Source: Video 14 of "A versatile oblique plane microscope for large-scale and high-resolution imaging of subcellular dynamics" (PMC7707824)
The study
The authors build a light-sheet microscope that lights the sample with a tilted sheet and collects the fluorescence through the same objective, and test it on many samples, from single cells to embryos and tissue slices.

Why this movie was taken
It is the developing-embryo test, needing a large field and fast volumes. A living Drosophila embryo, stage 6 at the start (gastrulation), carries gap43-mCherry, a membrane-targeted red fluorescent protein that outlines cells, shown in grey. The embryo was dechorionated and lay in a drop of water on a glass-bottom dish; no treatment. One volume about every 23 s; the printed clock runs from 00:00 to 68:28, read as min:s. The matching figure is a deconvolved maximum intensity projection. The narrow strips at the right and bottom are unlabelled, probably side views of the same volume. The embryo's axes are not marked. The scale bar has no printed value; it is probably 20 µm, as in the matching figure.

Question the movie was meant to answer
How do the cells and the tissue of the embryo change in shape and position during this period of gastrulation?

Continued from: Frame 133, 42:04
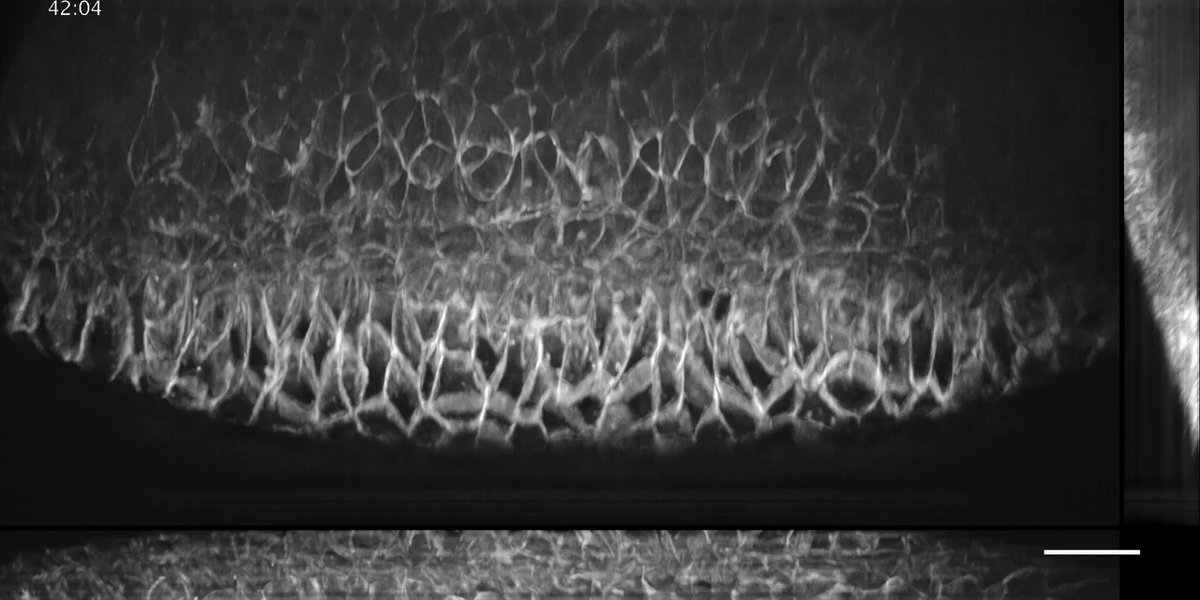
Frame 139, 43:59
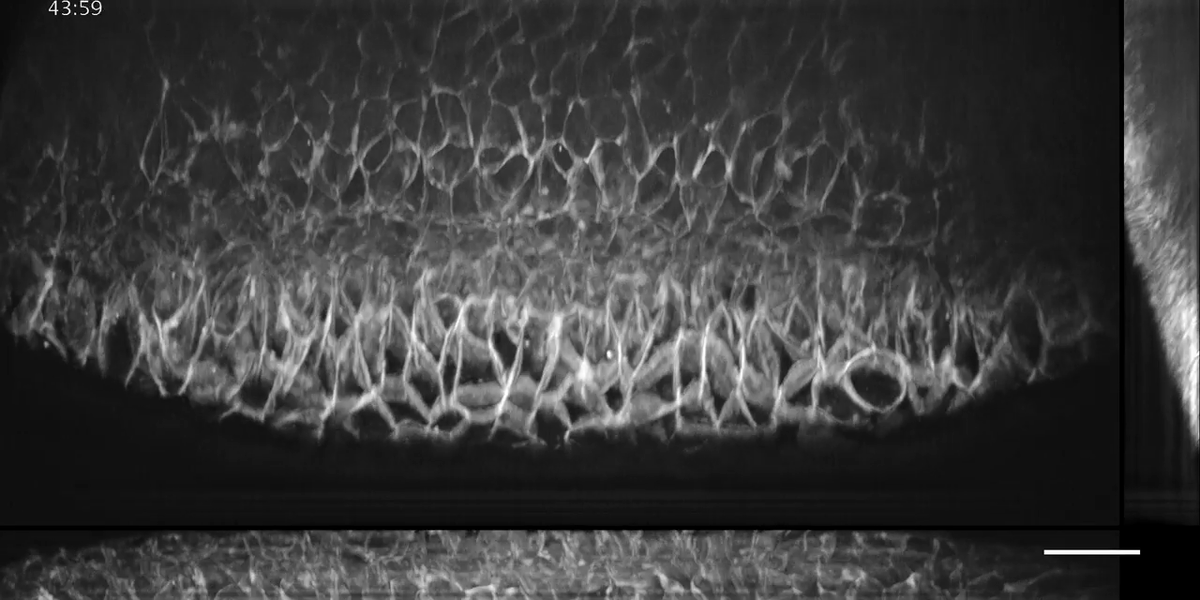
The ectoderm keeps flowing along the embryo, and still somewhat unevenly. The near-flank dark gap and the large rounded cell move about 5 µm toward the same end (20 µm bar), roughly 2.5 µm/min, opposite-flank polygons about 3 µm, and a tall junction at the trailing end only about 1–2 µm. This fits continuing germ-band extension, but stretching of the whole field has eased to about 0.5–1% per minute, so the movement is becoming more uniform.

The near-flank rounded cell reaches about 13 µm across and stays smooth and undivided. If it is mitotic, it has probably not begun cytokinesis. At the midline border near the leading end, a partial arc closes by about 42:50 into a rounded outline about 10 µm across, and broad profiles emerge at that tip, which fits staggered rounding. Meanwhile, a circular cell among the opposite-flank polygons becomes angular, perhaps leaving mitosis or being squeezed by neighbours; no furrow is visible. The midline's lengthwise membranes fragment further, probably as its cells continue repacking.

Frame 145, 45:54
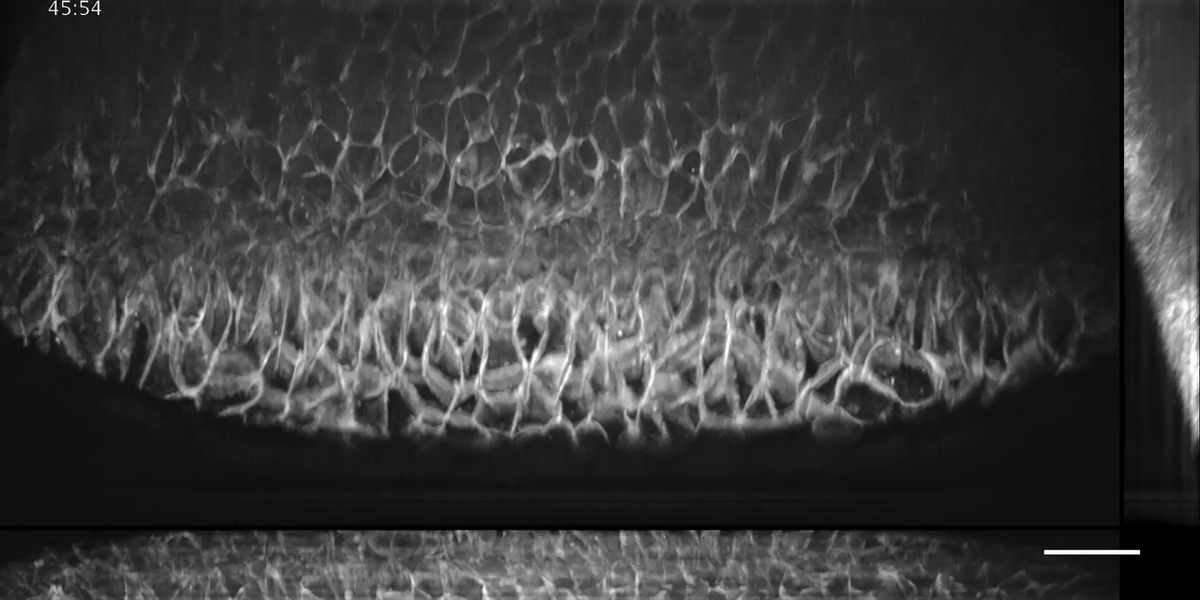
A large near-flank cell begins to divide while the ectoderm keeps flowing. It stays nearly circular until about 45:08, then elongates obliquely, from about 13 to roughly 17 µm (20 µm bar). By 45:54 its outline is indented on two opposite sides, between a paler half nearer the midline and a darker half toward the leading end. Anaphase elongation followed by an early cleavage furrow fits best. A separate dark neighbour already lay against its trailing side before this and only comes into fuller view, so it is not a product of the division.

Among the opposite-flank polygons, a rounded cell is bordered from about 44:45 by a thick, bright oblique membrane. This is not a partition inside one cell: the small profile on its other side was already a distinct cell, and its apex is slowly shrinking, as are two others along the same row. These cells may be constricting apically while their neighbours broaden.

Flow is nearly uniform, about 2.5–3 µm/min over most of the field and slower only at the trailing end, so lengthwise stretching is now weak.

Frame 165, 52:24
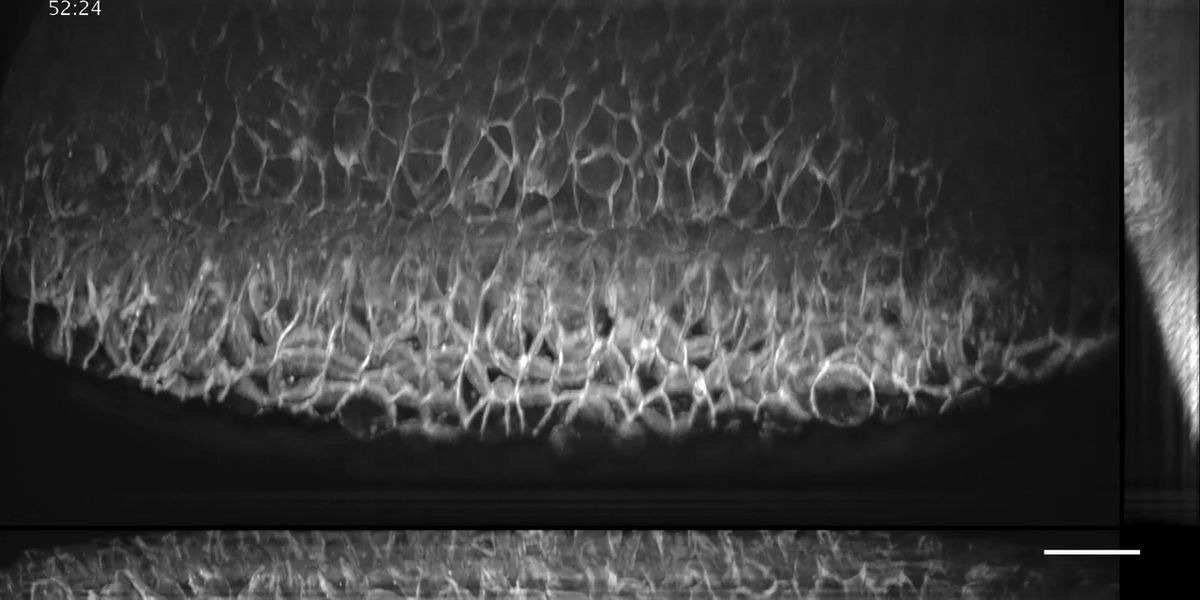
A near-flank cell completes its division here, and three opposite-flank cells narrow their apices. The indented cell splits by about 47:26 into a dark, compact daughter toward the leading end and a paler one nearer the midline, each about 8–10 µm across (20 µm bar). A third profile on the trailing side is the older neighbour. Indentation from opposite sides followed by separation makes cytokinesis the best reading even without a DNA marker. From about 50:06 another cell just behind rounds up, reaching a smooth circle about 13 µm across; a second bulges at the embryo's edge, extending the staggered rounding.

Along the row of opposite-flank cells next to the midline, three small dark apices shrink while their neighbours keep or gain area. One falls from about 30 to 10 µm² and another from about 23 to 10 µm². Progressive, spaced apical narrowing suggests ingression, and neuroblasts leave the ventral neurectoderm in this way in other embryos; identity is not marked here, and squeezing by rounding neighbours could contribute.

Both flanks travel about 13–15 µm, near 2.3 µm/min, almost equally at both ends. The tissue is being carried along the embryo with little local stretching, as if extension were now acting mainly outside this field.

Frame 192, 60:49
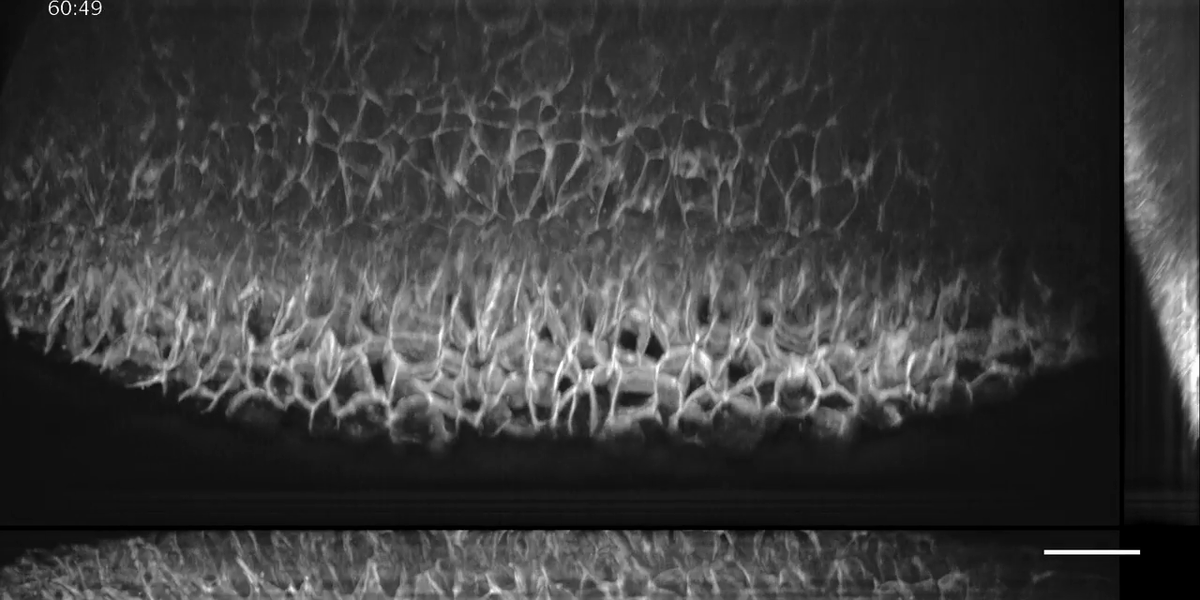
The ectoderm shows its clearest division so far while narrowed apices close on the opposite flank. The round near-flank cell swells slightly by 53:33, is notched at 53:56, and by 54:42 is pinched from two sides into two lobes. Bright membrane closes between them by about 55:28, leaving two smaller daughters that persist past 56:36. This is elongation, furrow ingression and abscission plane in order, taking roughly two minutes. A neighbour just behind then rounds to about 11 µm (20 µm bar) by 58:08 and shrinks soon after. The round opposite-flank cell loses its circle by about 56:36, leaving oblique membranes. By 60:49 compact polygons line the near-flank edge, probably daughters and recovering cells reforming junctions, though dark gaps persist between some of them.

The three shrinking apices vanish one by one. Two close by about 55:50, and the last, a 3 µm ring at 54–56 min, is still open at 57:23 and gone by about 60:00, with neighbours meeting over the sites. Gradual closure argues against mere gaps and favours cells leaving the surface, probably neuroblasts, although their bodies cannot be followed beneath.

The field moves almost uniformly at 2–3 µm/min without stretching, while the embryo's edge stays in place. Tissue therefore slides within a stationary embryo, probably driven by movement elsewhere in the germ band.

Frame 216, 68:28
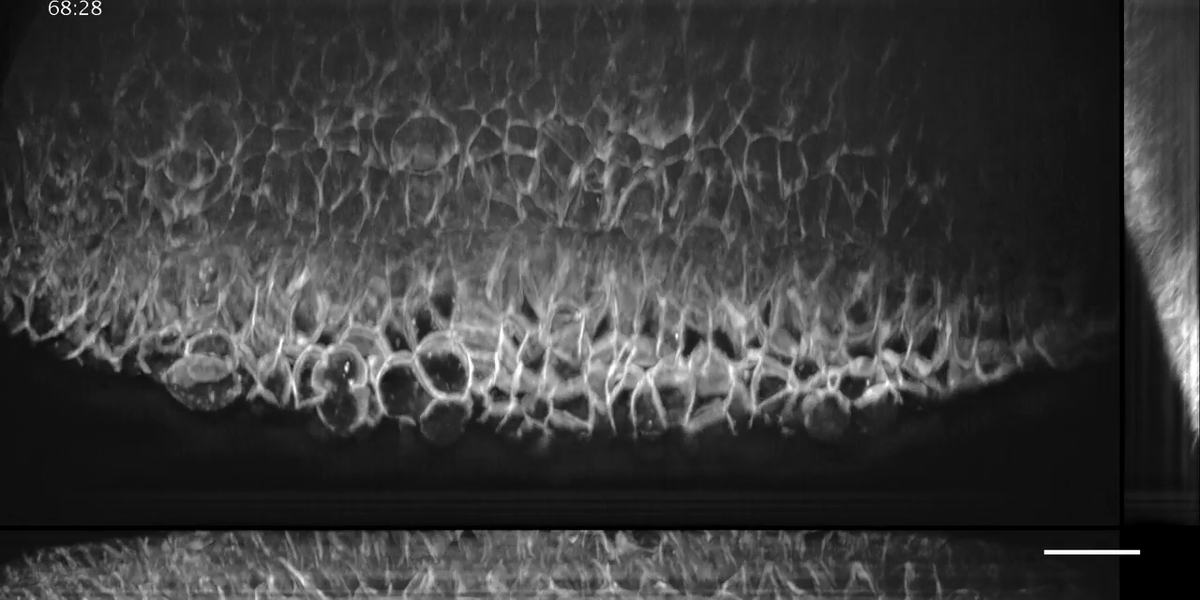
The ectoderm is entering a fresh, staggered burst of rounding and division. From 62:20 to 64:38 several cells along the near-flank edge swell into circles about 12–14 µm across (20 µm bar), and one opposite-flank cell follows. One near-flank cell is round at 66:10, elongated across the embryo's length by 67:19 and pinched from both sides into two lobes by 68:28, its interior still continuous between them: anaphase elongation followed by an unfinished cleavage furrow. A rounded neighbour beside it has its own outline and does not supply a lobe. A second cell, toward the trailing end, broadens by 66:10, is notched at 66:33 and is split by a bright membrane by 67:42, its two halves lying along the embryo's length. Neighbouring cells therefore divide in different directions, perhaps because local crowding steers the spindle, as stress does in other embryos [PMC11165716].

Landmarks on both flanks drift together at about 1.5–2 µm/min, somewhat slower than before and nearly the same from end to end, so the tissue in view is carried along without much further stretching.

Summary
This embryo reshapes one epithelial sheet by folding, convergence and extension, cell division and, probably, cell ingression. Gap43-mCherry shows membranes; the forces are inferred from other work. From 00:00 to about 02:40, small crowded midline cells, probably apically constricting mesoderm, leave the surface as the ventral furrow seals, and both flanks are pulled toward the seam. By 09:33 the near-flank ectoderm regains compact polygonal apices. That recovery is transient: by 14:55 these cells lean or shear, and they later stretch into long outlines.

The ectoderm begins to lengthen at about 03:00, while the furrow is still settling. Stretching peaks near 5% per minute at about 15:00–19:00, when the leading end, probably posterior, flows at 6–7 µm/min (20 µm bar) and the other end drifts backward. It halves abruptly at about 23:00, continues at 1–2% per minute, and is nearly absent after about 46:00, although the whole field still moves at 1.5–3 µm/min. Midline cells round by 34:02–35:11, then cells on both flanks. Near-flank divisions with visible furrows occur at about 45:30–47:26, 53:56–55:28 and 66:10–68:28. Three opposite-flank apices shrink and close by about 60:00.

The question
The movie answers this well for tissue and cell shape. Furrow closure is clear: the crowded band and open groove at 00:00 become a sharp seam by 04:58. Cell-shape change is also clear, from compact polygons (00:00, 09:33) to tilted or stretched near-flank cells (14:55, 35:11) and large rounded cells (45:54, 68:28). Germ-band extension is supported by three observations: both flanks converge, the two ends of the field move apart, and a junction across the axis shrinks by 19:53 and is replaced by a lengthwise separation of its two cells by 28:41. One followed exchange does not say how much of the extension intercalation supplies. Division is shown by furrows, though without a DNA marker mitotic stage is inferred. Projection of overlapping depths leaves stretching and leaning hard to separate.

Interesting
1. Extension slows abruptly at about 23:00, roughly 20 minutes after it begins. This could be the end of the posterior endoderm's pull, since cell elongation along the axis stops abruptly in other embryos when the midgut drops inward [PMC4636290]. I am confident of the slowing, less of its cause. Imaging the posterior pole in the same embryo, or repeating this in *torso-like* mutants, which lack that invagination, would test it.

2. Rounding is patchy and staggered: midline-border cells round before near-flank cells, while the tissue keeps flowing. This fits the timed mitotic domains known elsewhere, with mesectoderm among the first [PMC11165716]. Late divisions run in different directions in neighbouring cells. I am confident of the near-flank divisions, less of the midline ones. A histone marker would test them, and *string* mutants, which lack these divisions, would show whether the flow depends on them.

3. Three spaced opposite-flank apices near the midline shrink over 15 minutes or more and close by about 60:00. They are probably ingressing neuroblasts, though rounding neighbours could squeeze them. Confidence is high for the shrinkage and moderate for the identity; a neuroblast marker such as Worniu with labelled myosin could decide.

